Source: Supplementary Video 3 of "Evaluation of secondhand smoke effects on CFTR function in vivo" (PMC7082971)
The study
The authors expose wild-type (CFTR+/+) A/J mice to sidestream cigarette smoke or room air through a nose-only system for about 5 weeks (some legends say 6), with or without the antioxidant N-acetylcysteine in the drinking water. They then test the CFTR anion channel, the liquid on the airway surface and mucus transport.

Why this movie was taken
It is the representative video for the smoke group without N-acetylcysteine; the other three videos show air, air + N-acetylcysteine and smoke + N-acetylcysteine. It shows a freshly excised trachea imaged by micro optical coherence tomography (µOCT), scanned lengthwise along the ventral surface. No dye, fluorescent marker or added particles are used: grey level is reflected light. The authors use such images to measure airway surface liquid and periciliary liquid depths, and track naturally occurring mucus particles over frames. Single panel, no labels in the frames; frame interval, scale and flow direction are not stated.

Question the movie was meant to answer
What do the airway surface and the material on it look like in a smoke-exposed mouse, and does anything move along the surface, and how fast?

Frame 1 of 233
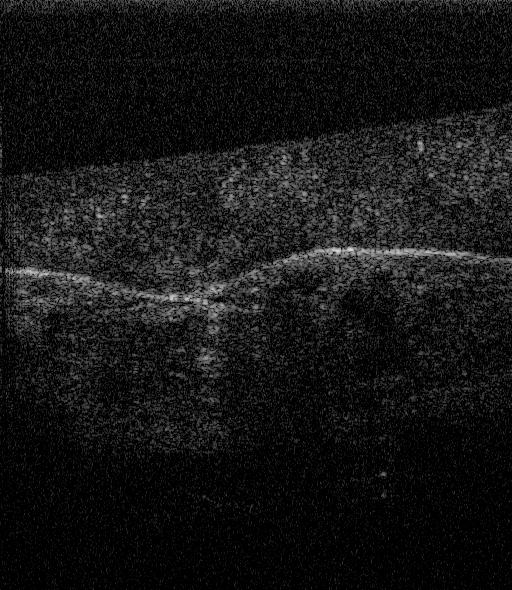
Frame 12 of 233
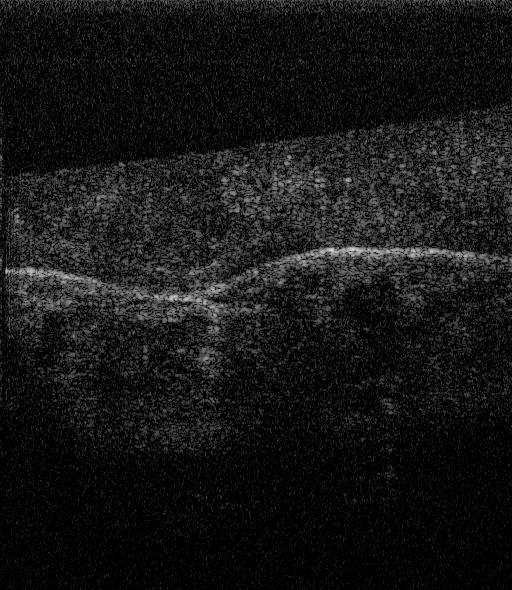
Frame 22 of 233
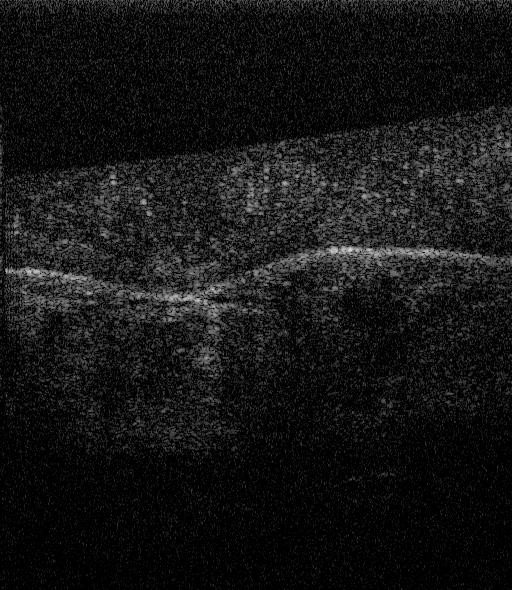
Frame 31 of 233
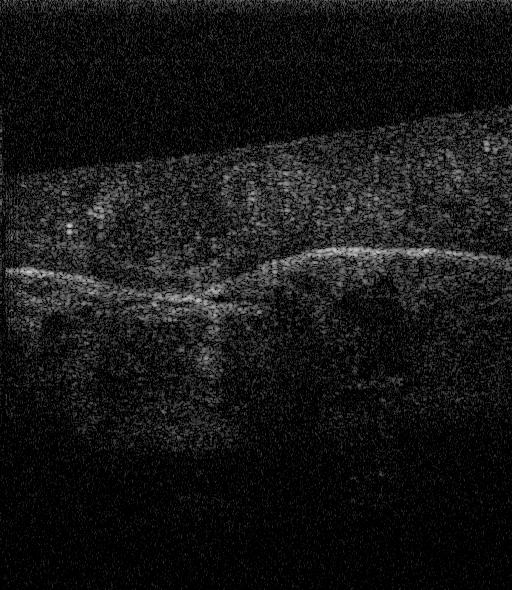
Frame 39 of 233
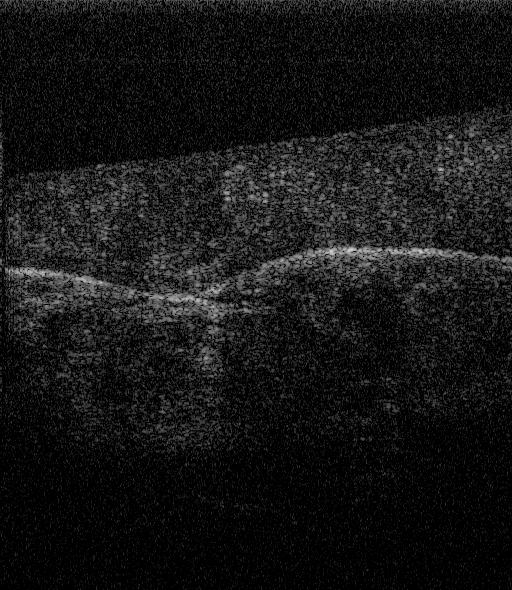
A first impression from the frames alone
Neighbouring eddies turn the same way, which fits cat's-eye loops in a two-way shear flow better than convection rolls. Seen (earlier tracking): three side-by-side loops share one sense of rotation. Upper liquid drifts from the dip past the hump, liquid near the epithelium beyond the crest returns faster, and a few specks between the loops stay fixed. Established physics: neighbouring thermal or evaporation-driven rolls normally alternate in sense. Same-sense loops joined by stagnation points arise where two opposed streams slide past each other, as above an undulating driven floor. Inference: there may be one continuous counterflow, floor stream plus return stream, with the cartilage-related undulation or patchy ciliation breaking it into loops. That makes a floor driver such as cilia more likely than drying, and it means some liquid could still pass between the loops.

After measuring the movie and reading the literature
Same-way whirlpools in liquid over smoke-exposed mouse windpipe
In one movie, liquid pooled on a freshly removed mouse windpipe turns in four side-by-side slow whirlpools that all rotate the same way, which does not fit ordinary convection rolls, but what drives them (cilia on the tissue below or a pull at the air surface above) is not settled.

What did not work comes first. The reader's explanation needs a driven floor with an unbroken stream, and this movie does not show one. When both halves had to agree, floor flow was measurable in only 7 of 28 columns: leftward in 5, rightward in 2, and none on the hump. Where floor and surface could be compared without contamination, the floor was faster in 1 of 2 columns. Arresting cilia, sealing the surface and imaging neighbouring planes cannot be done from these files.

The circulation itself is real. A velocity map of all 233 frames shows four clockwise cells, one more than first reported. Four of four turn the same way in both halves of the movie, the field repeats between halves (r = 0.84 and 0.74), and it disappears when frames are shuffled. Only one cell, above the hump, is resolved on all four sides; another is cut by the frame edge, and the floors of two are blurred because tissue under moving liquid seems to move with it.

The topology fits cat's-eye loops. Saddles appear in three of three gaps, and a stream under the air surface runs rightward at 24 of 24 sampled positions, slowest over the saddles. Flux in and out balances in the scan plane (r = -0.91, 25% residual), though local divergence did not (r = -0.12).

Same-sense cells argue against alternating convection rolls, but a surface pulled from above would also give them. Two measurements favour the floor: whole-movie profiles over the hump are steepest next to the tissue, and the air control has leftward flow just above the epithelium with rightward flow higher up. One result counts against a general rule: in smoke+NAC all flow runs one way and the surface is faster in 21 of 21 columns. I therefore put floor drive at about 0.55 in this movie and surface traction at 0.25. Patchy cilia as the cause of separate cells is inference only.

A faint counter-rotating roll low in the dip is not excluded: an injected one was clearly recovered at one of three contrasts.

The chain appears in one of four movies, so nothing can be said about smoke. The paper reports one transport rate per trachea and no circulation. The nearest paper opened, PMC5678121, maps cilia-driven flow on trachea without such loops in the passages read; recirculation is otherwise a known nuisance. What is left as new is the upright same-sense chain itself.

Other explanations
1. Surface traction from above (Marangoni stress, draught, drainage) with return along the floor: about 0.25, raised after a check. It also gives same-sense cells, so same sense alone does NOT identify the floor. For: smoke+NAC is surface-fast in 21 of 21 columns; surface flow is rightward everywhere here. Against: steeper shear at the floor over the hump; the air-control counterflow.

2. Slices through three-dimensional swirls: about 0.12. Partly against: flux balance r = -0.91. For: 25% residual, and local divergence did not balance (r = -0.12).

3. Alternating thermal or evaporation rolls: about 0.06. Against: 4 of 4 neighbours share one sense. A faint counter-rotating roll low in the dip is not excluded: an injected 0.3 px/frame roll was clearly recovered at only 1 of 3 contrasts, the highest.

4. Imaging artefact as the source of the cells: about 0.02. It is real for the floor: tissue under moving liquid 'moves' with it (+0.7 to +1.3 at x=108, y 230-265), so the floor limbs of L1 and L2 are unreliable.

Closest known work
NEAREST OPENED: PMC5678121: OCT particle velocimetry of cilia-driven flow on Xenopus and mouse trachea, with beads 100-150 µm above the surface; flow stagnates over an injury. Same: side-view flow over trachea. Left as new: the upright same-sense cells with saddles between opposed streams; I found none in the passages read.
- PMC12779159 (opened): 3D simulation; ciliary clusters make vortices that merge into swirls. Model, mostly top-view, no measured chain.
- PMC11092836 (opened): fields of view chosen so that no recirculation is observable, so recirculation is a known nuisance.
- PMC3553101 (opened): the µOCT method; one-way mucus flow.
- PMC5510807 (opened): beads near cilia; no return flow in passages searched.
- PMC5799192 (listing only): mucus swirls in human bronchial cultures; as I recall, flat in the plane of the sheet.
- Recalled, not checked: Ramirez-San Juan 2020; textbook cat's-eye flow.

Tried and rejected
Short-lag correlation (plotted) locked to zero because motion is only ~0.3 px/frame; replaced by a search over lags 3-12. Local divergence too noisy as a planarity test (r = -0.12); flux balance used instead. Vertical high-pass and kymograph spectra and the strict half-split floor test did not recover a floor stream through the dip, under L2 or on the hump; unresolved, not absent. The same strict test gave mixed signs in air+NAC (3 left, 4 right) and only 2 of 28 floor columns in air control, so it has low power near the floor. No calibrated speeds: frame interval and scale are not stated.

